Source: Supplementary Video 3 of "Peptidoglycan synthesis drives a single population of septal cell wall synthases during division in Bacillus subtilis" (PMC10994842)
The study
The authors track single molecules of PBP2B, a transpeptidase that crosslinks new septal peptidoglycan, in live B. subtilis. Cells stand upright in agarose micro-holes, so the whole division septum lies in one imaging plane, seen end-on.

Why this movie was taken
It is one of two example movies of cells given excess penicillin G (20 µg/ml), which binds the catalytic site of PBP2B and blocks transpeptidation; imaging began soon after treatment. It shows one septum of one cell (strain SH147: HaloTag–PBP2B, GFP–FtsZ, Δhag) in rich medium at 30 °C. Single greyscale panel: the signal is HaloTag–PBP2B, sparsely labelled with JFX554 dye (250 pM) so that individual molecules appear as spots; only a fraction of the molecules carry dye. GFP–FtsZ was used to find the septum and is not shown here. 561 nm ring-HiLO illumination, 500 ms exposure, one frame per second; printed clock (min:s) runs 00:00 to 02:28. Scale bar 1 µm.

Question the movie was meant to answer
How do PBP2B molecules at the septum behave over time when their transpeptidase activity is blocked?

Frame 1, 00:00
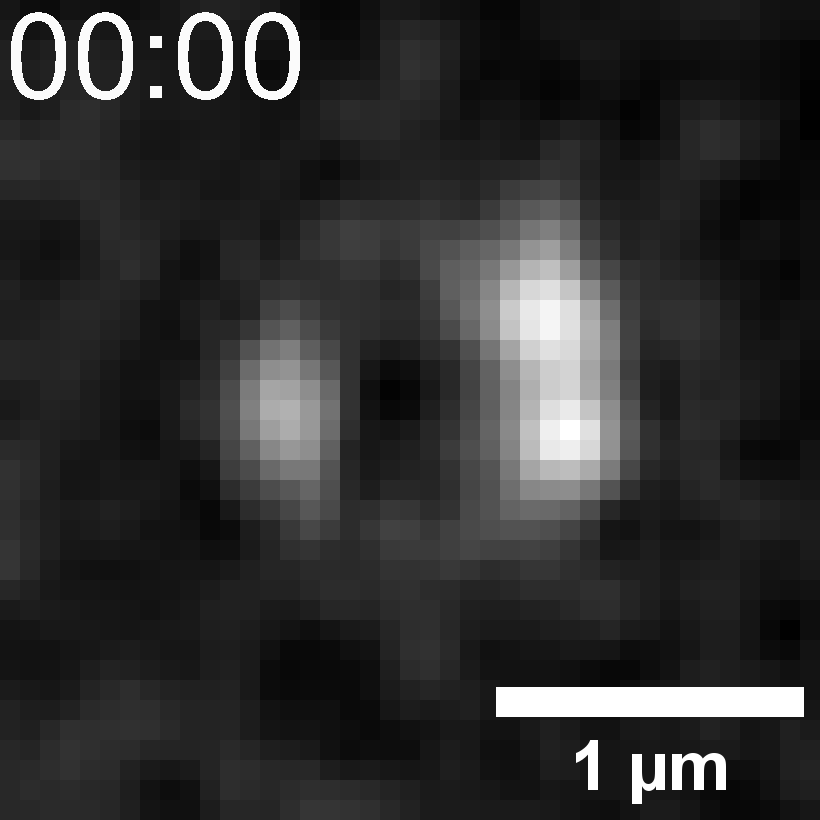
PBP2B is a membrane-anchored transpeptidase that crosslinks glycan strands into the growing septal wall, working with its partner FtsW, which polymerises those strands from lipid II. The enzymes sit at the leading edge of the inward-growing septum, beneath which FtsZ filaments treadmill around the division ring. In dividing bacteria, septal synthases are known to move processively around this ring. What drives them is the question: if FtsZ treadmilling carries them, blocking crosslinking should leave motion largely intact, whereas if synthesis itself powers them, penicillin G, acylating the catalytic site of PBP2B, should slow or stop them.

At the start, labelled PBP2B is already held at the septum. One dimmer spot lies on one side, and an elongated patch with two peaks about 0.4 µm apart lies on the other, so probably at least three molecules are present. The two sides are roughly 0.9 µm apart, consistent with an annulus around a still-open septum, although the dark gaps may simply hold unlabelled enzyme. Freely diffusing molecules would blur over a 500 ms exposure, so these compact spots suggest molecules that are bound or moving slowly. A single frame cannot distinguish those, nor show whether the drug has yet inactivated each molecule.

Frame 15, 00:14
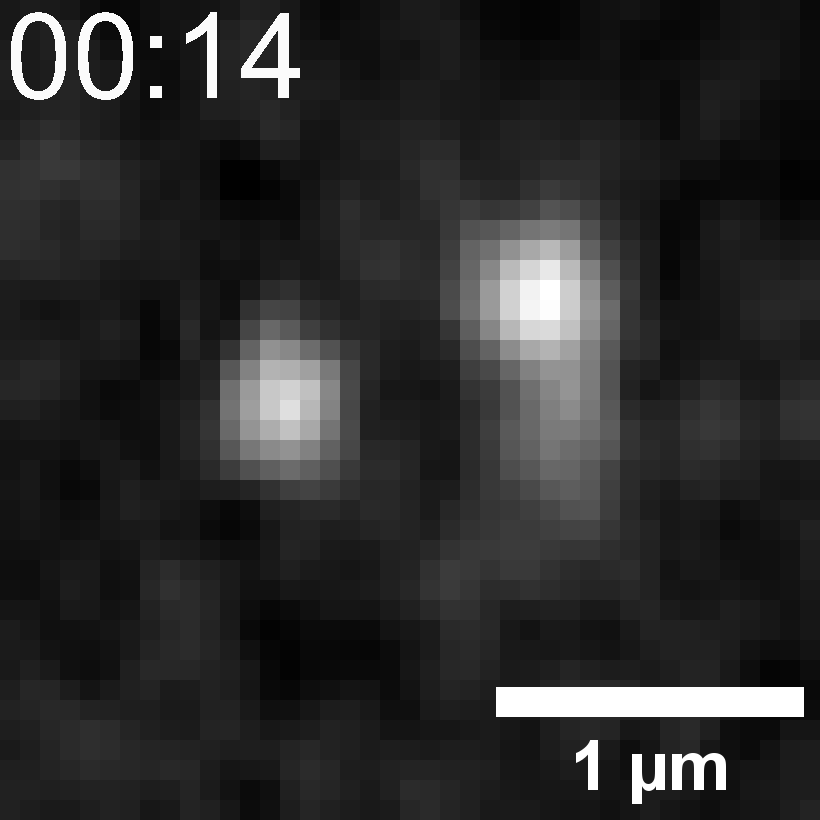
PBP2B molecules are staying put at the septum, as expected if their movement depends on synthesis that penicillin G has blocked. Over 14 s the isolated spot shifts by no more than a pixel, and the upper peak of the opposite pair by less than about 0.1 µm, close to what one can resolve here. In other work, septal synthases and treadmilling FtsZ move at roughly 10–40 nm/s, which would carry a molecule about 0.15–0.5 µm along the ring in this time. Being carried steadily by FtsZ therefore looks unlikely for these molecules, though a natural pause could also last this long.

The lower peak of the pair holds its place until at least 00:12, then is much dimmer at 00:14, without a matching spot appearing further round the ring. Its dye has probably bleached or blinked, or the enzyme has left the septum. The faint signal remaining there could be another labelled molecule.

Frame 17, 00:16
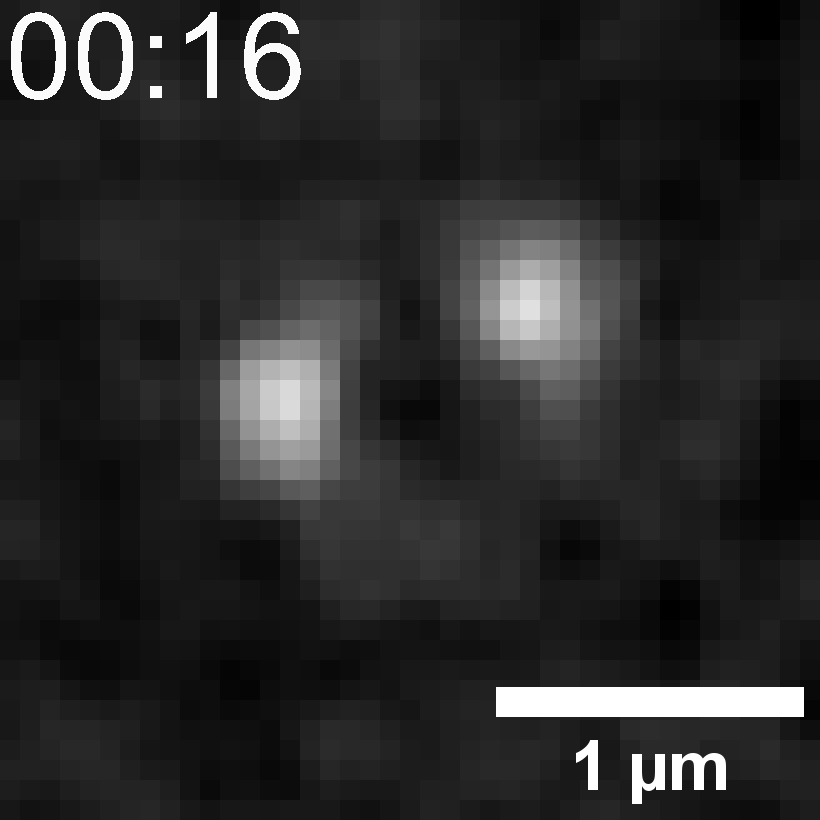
The septum has lost the last clear signal from the lower PBP2B molecule of the pair, while the other two spots remain anchored. The dim signal left at 00:14 is almost gone by 00:15, so it was more likely the same molecule disappearing than another labelled enzyme, as I suggested earlier. A dye that switched off partway through the 500 ms exposure would give this kind of half-bright image, as could an enzyme released into the membrane and blurred by diffusion. No equally bright spot appears further along the ring, which argues against slow transport by FtsZ. The very faint haze between the two sides is too close to background to identify as diffusing PBP2B.

The two remaining spots move by no more than about a pixel (roughly 65 nm). Two seconds is too short to test motion at 10–40 nm/s, but both spots still sit near their starting positions after 16 s, which fits synthases stalled by penicillin G.

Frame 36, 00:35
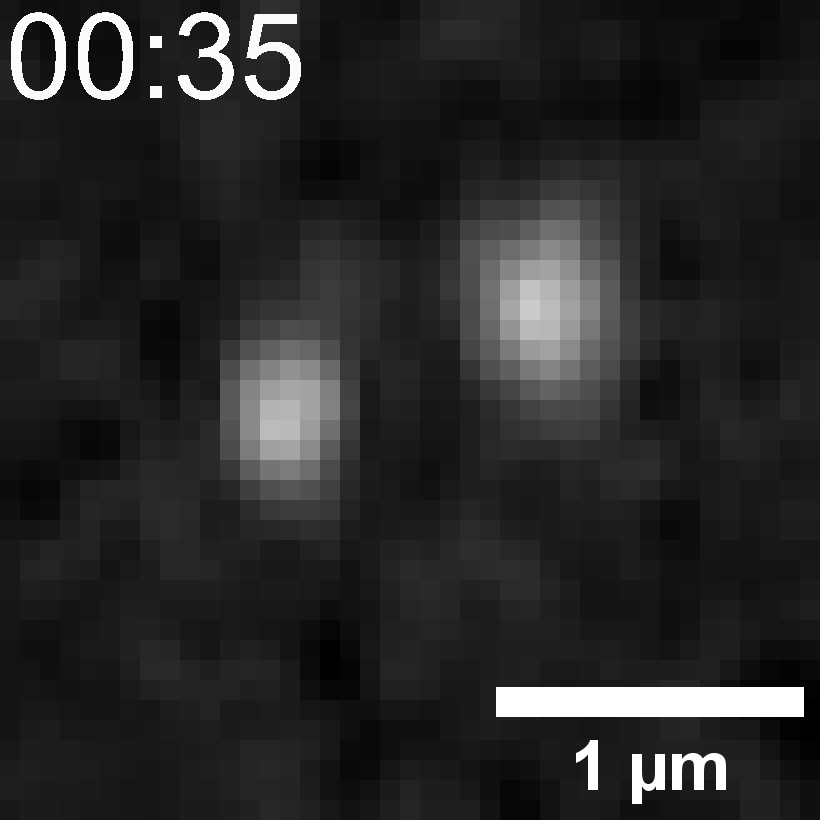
Both remaining PBP2B molecules stay anchored on opposite sides of the septum, and the case for stalling grows. Over these 19 s each spot ends within about 65 nm of where it began, with small back-and-forth shifts and no clear progress around the ring. At 10–40 nm/s they would have moved about 0.2–0.8 µm here, and 0.35–1.4 µm since the start. A natural pause is harder to invoke when both molecules stay still together, but it is not yet excluded: at an untreated septum filmed the same way, one PBP2B molecule lingers within about 40 nm for 34 s, while its neighbour travels at about 13 nm/s. The likeliest reading is that penicillin G has blocked crosslinking and left the synthase complexes held in place, perhaps by their unfinished glycan strands or by other division proteins. FtsZ is not shown, so its treadmilling cannot be checked here.

The lower molecule does not visibly return, which makes bleaching or release likelier than a brief blink. No new labelled PBP2B clearly docks. The survivors' slight dimming is within frame-to-frame flicker.

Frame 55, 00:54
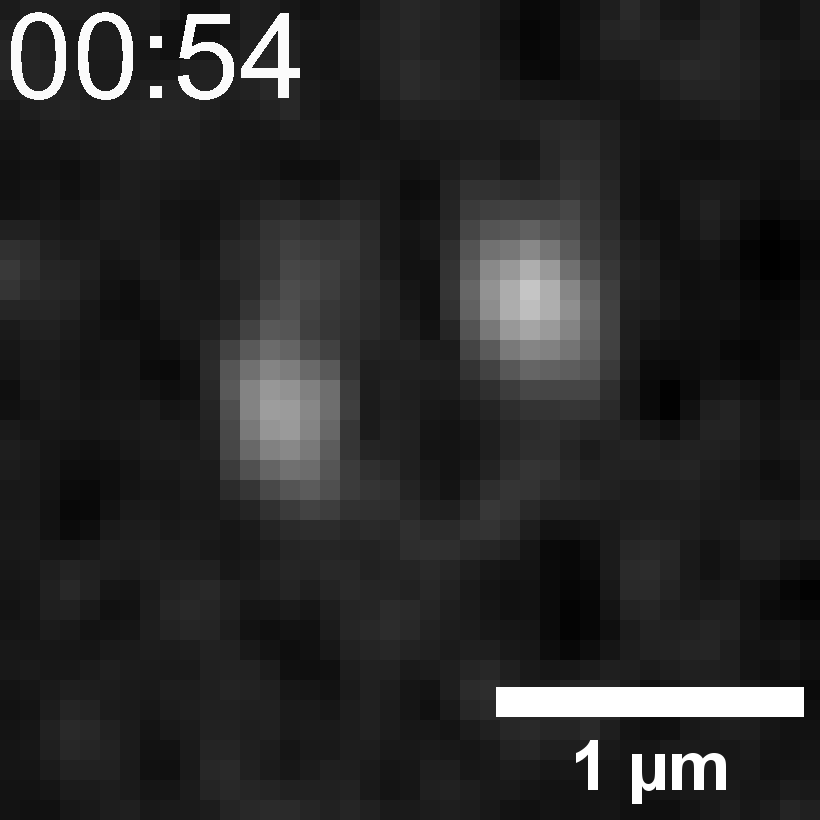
Both PBP2B molecules remain locked in place at the septum, now for 54 s, so the arrest is lasting rather than a short pause. Each ends within a pixel (roughly 65 nm) of its position at 00:35, and their small shifts show no consistent direction around the ring. At 10–40 nm/s they would have travelled about 0.5–2 µm since the start.

This persistence also says something about the anchor. In other work, individual FtsZ subunits stay in treadmilling filaments for only seconds to about ten seconds, so binding to one stationary subunit would probably not hold an enzyme this long. Attachment to the septal wall, perhaps through an uncrosslinked nascent strand, is a better guess, though this movie cannot identify it.

The molecule on the isolated side is somewhat dimmer from 00:48, without a clear bleaching step. Faint haze beside it could be diffusing PBP2B, but it comes and goes near background, so I would not count it as new recruitment.

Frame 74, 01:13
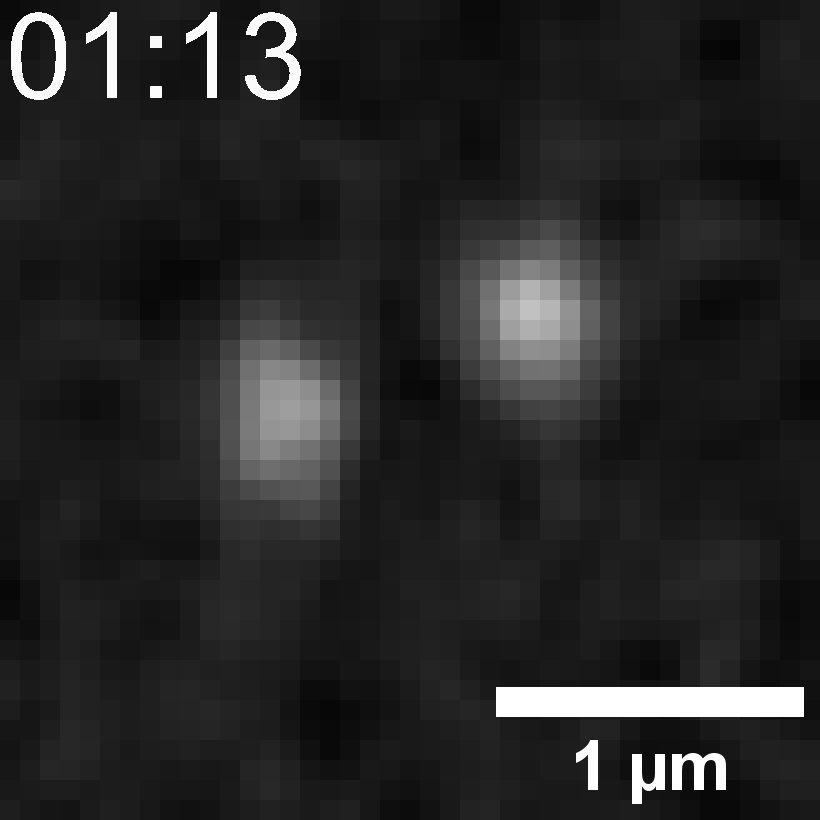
Both PBP2B molecules remain arrested on opposite sides of the septum, now for 73 s. Each stays within about 65 nm of its position at 00:54, with no sustained progress around the ring, whereas at 10–40 nm/s they would have travelled about 0.7–2.9 µm since the start. The upper end of that range is about a full lap of a ring this size. At 73 s the arrest is about twice as long as the longest pause within 40 nm seen at an untreated septum filmed the same way (34 s), though that comparison also rests on few molecules.

The molecules also stay about 0.9 µm apart, so neither has visibly moved inward. This fits halted septal growth under penicillin G, but it is a weak test, because normal inward growth over a minute would be hard to resolve.

The isolated molecule brightens briefly around 01:04, but on average it stays roughly a tenth dimmer than before 00:45, while the molecule opposite does not dim. So small a loss is not a bleaching step or a departure. That side of the septum may sit slightly further from best focus, or the dye may be in a dimmer state. No new labelled PBP2B clearly docks, though with such sparse labelling, unlabelled enzyme could still be exchanging unseen.

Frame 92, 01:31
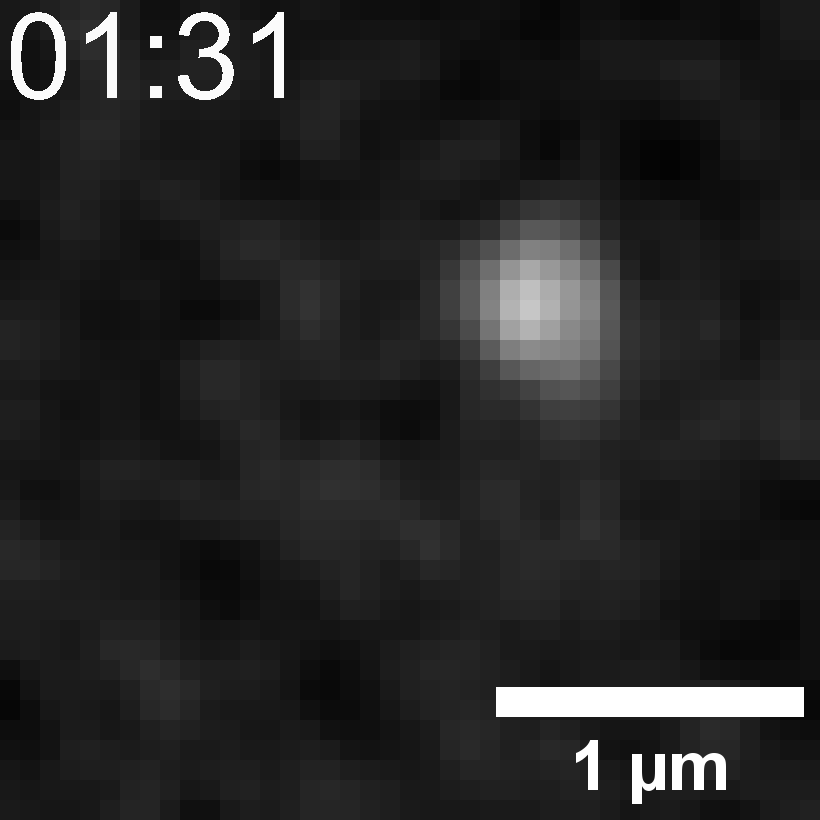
The septum has lost the signal from one of its two arrested PBP2B molecules, the dimmer one at 01:13, while the molecule opposite stays locked in place. The lost molecule holds its position within about 65 nm and is still at its usual brightness at 01:29. It is about half as bright, in the same place, at 01:30, and gone by 01:31. A loss completed within about two seconds, with no movement along the ring beforehand, fits a single dye bleaching or blinking off partway through the 01:30 exposure. Release of the enzyme into the membrane at that moment, where diffusion would blur it, would look the same. The faint haze left around the ring is too weak to tell them apart.

This molecule stayed anchored for at least 89 s, a minimum that bleaching may have cut short. The survivor has now been still for 91 s, during which transport at 10–40 nm/s would have covered about 0.9–3.6 µm. While both were visible, what little they shifted (about 20–30 nm) was mostly shared, as expected if the whole cell drifts slightly rather than the molecules advancing. That still favours synthases stalled by penicillin G, but the evidence from here rests on one molecule.

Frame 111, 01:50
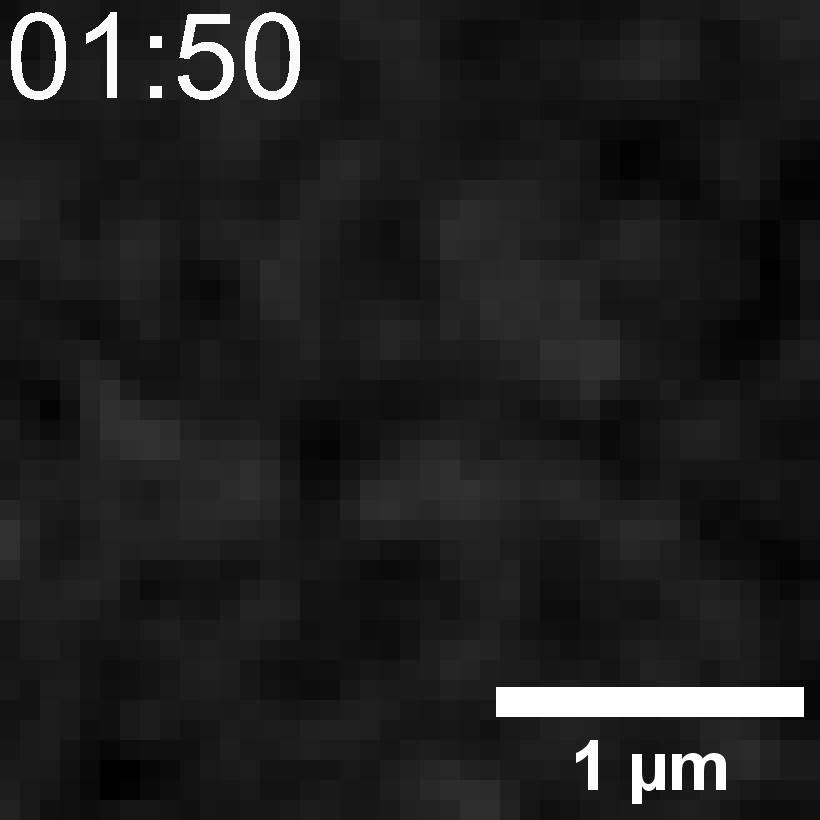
The septum has now lost the signal from its last visible PBP2B molecule, which stayed arrested until the end. It is still at full brightness at 01:48, less than 0.1 µm from its 01:31 position. At 01:49 it is dimmer and slightly broader, and by 01:50 it is gone, with no spot elsewhere around the ring. A steady signal followed by loss within about two seconds is what a single dye bleaching or blinking off partway through an exposure would give, and the broader last image leaves room for the enzyme coming loose and diffusing into the membrane.

This molecule was held for at least 109 s, in which transport at 10–40 nm/s would have covered about 1.1–4.4 µm, potentially more than a full lap. None of the three molecules visibly moved along the ring before its signal vanished, which fits synthases stalled by penicillin G rather than carried by FtsZ. In other work, FtsZ in B. subtilis keeps treadmilling for minutes under penicillin G (PMC8079713). The dark septum need not be empty, since most PBP2B is unlabelled.

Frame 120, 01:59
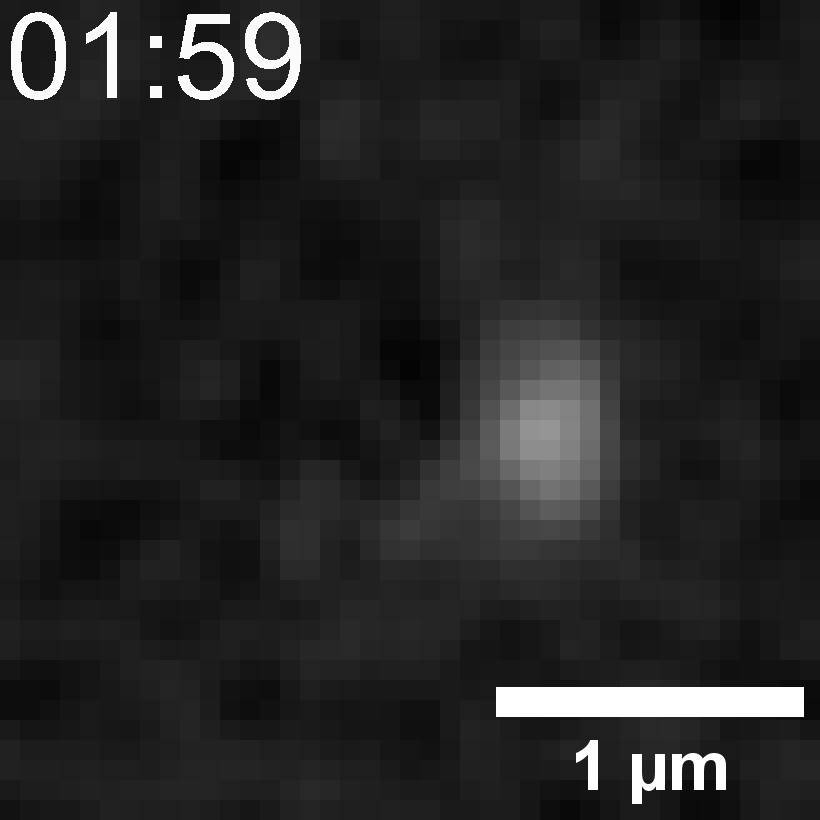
The septum regains a labelled PBP2B molecule, the first clear new signal since the original three. From 01:50 to 01:57 no spot is visible, but a faint haze remains that, averaged over those seconds, is slightly brighter around the annulus than inside or beyond it. Labelled PBP2B diffusing in the membrane would probably look like this, although cell autofluorescence could too. A weak patch then appears on one side at 01:58, and by 01:59 a bright spot is there. Dim signal followed by bright could mean an enzyme that diffused in the membrane and was then captured, or a dark dye on an enzyme already in place switching back on.

The spot lies within about 60 nm of where the first molecule disappeared at 00:15, close to what can be resolved. That makes recovery of the same dye a serious possibility, in which case the early loss was a long dark state and the enzyme never left. A second enzyme docking at the same favoured site, or chance, would give the same picture. Its slight elongation is shared by the other spots and so says little about movement, but a weak tail bends toward the neighbouring part of the ring. If it is a new arrival, septal docking probably does not require free PBP2B active sites, though this molecule's drug state is unknown. One bright frame cannot show whether it will stay anchored.

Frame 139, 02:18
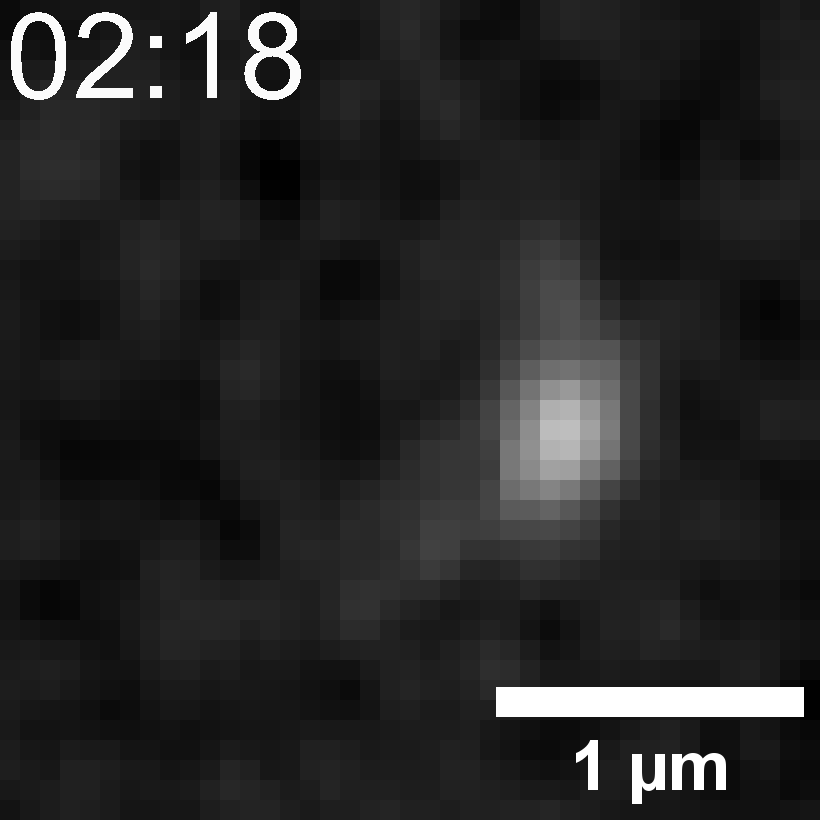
The newly visible PBP2B molecule has settled into the same arrest as the first three. It stays within about a pixel (roughly 65 nm) of its 01:59 position for 19 s, without sustained progress around the ring, whereas transport at 10–40 nm/s would have carried it about 0.2–0.8 µm. It is brighter and more compact by 02:02 and then holds fairly steady, so the broad, dim spot at 01:59 probably caught it still settling or moving locally. The tail I noted then was not the start of travel: faint extensions come and go on both sides of the spot, perhaps from labelled PBP2B diffusing nearby, though they are close to background.

If this is a new arrival, penicillin G has left the septum able to capture the enzyme but not set it moving, which is hard to square with FtsZ carrying it. If a dark dye recovered instead, the enzyme was simply stalled there already. The movie cannot separate these, and 19 s alone does not exclude a pause.

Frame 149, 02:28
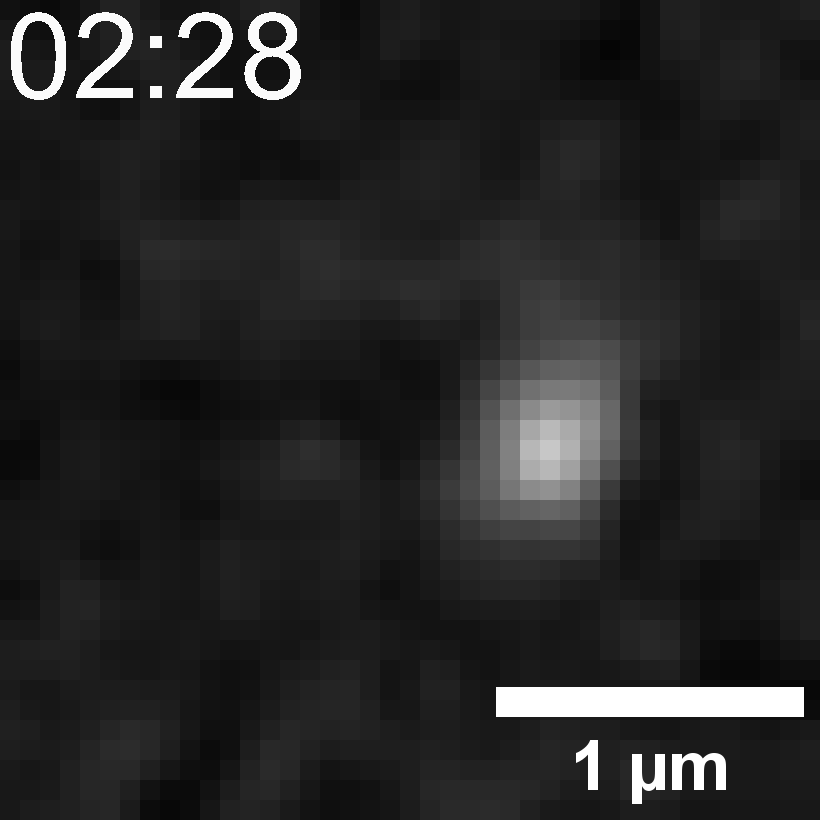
The late-appearing PBP2B signal stays arrested until the movie ends, now for 29 s after it became visible. It ends about 50 nm from its 02:18 position, but gets there by small back-and-forth shifts rather than steady progress. At 10–40 nm/s it would have covered about 0.3–1.2 µm since 01:59. Its steady brightness suggests the same bound enzyme throughout, while the faint extensions beside it fade or flicker without becoming spots.

Across the movie, none of the four labelled signals visibly travels around the septum, including the one that appeared late, which may be a new enzyme or the first molecule's dye recovering. In other work on B. subtilis, FtsZ keeps treadmilling for minutes under penicillin G (PMC8079713). If that holds here, moving filaments alone do not carry PBP2B, and its motion probably requires active synthesis. If the drug has reached these enzymes, blocking them does not release them from the septum. This is one septum with few molecules, so the comparison needs untreated cells and FtsZ imaged alongside.

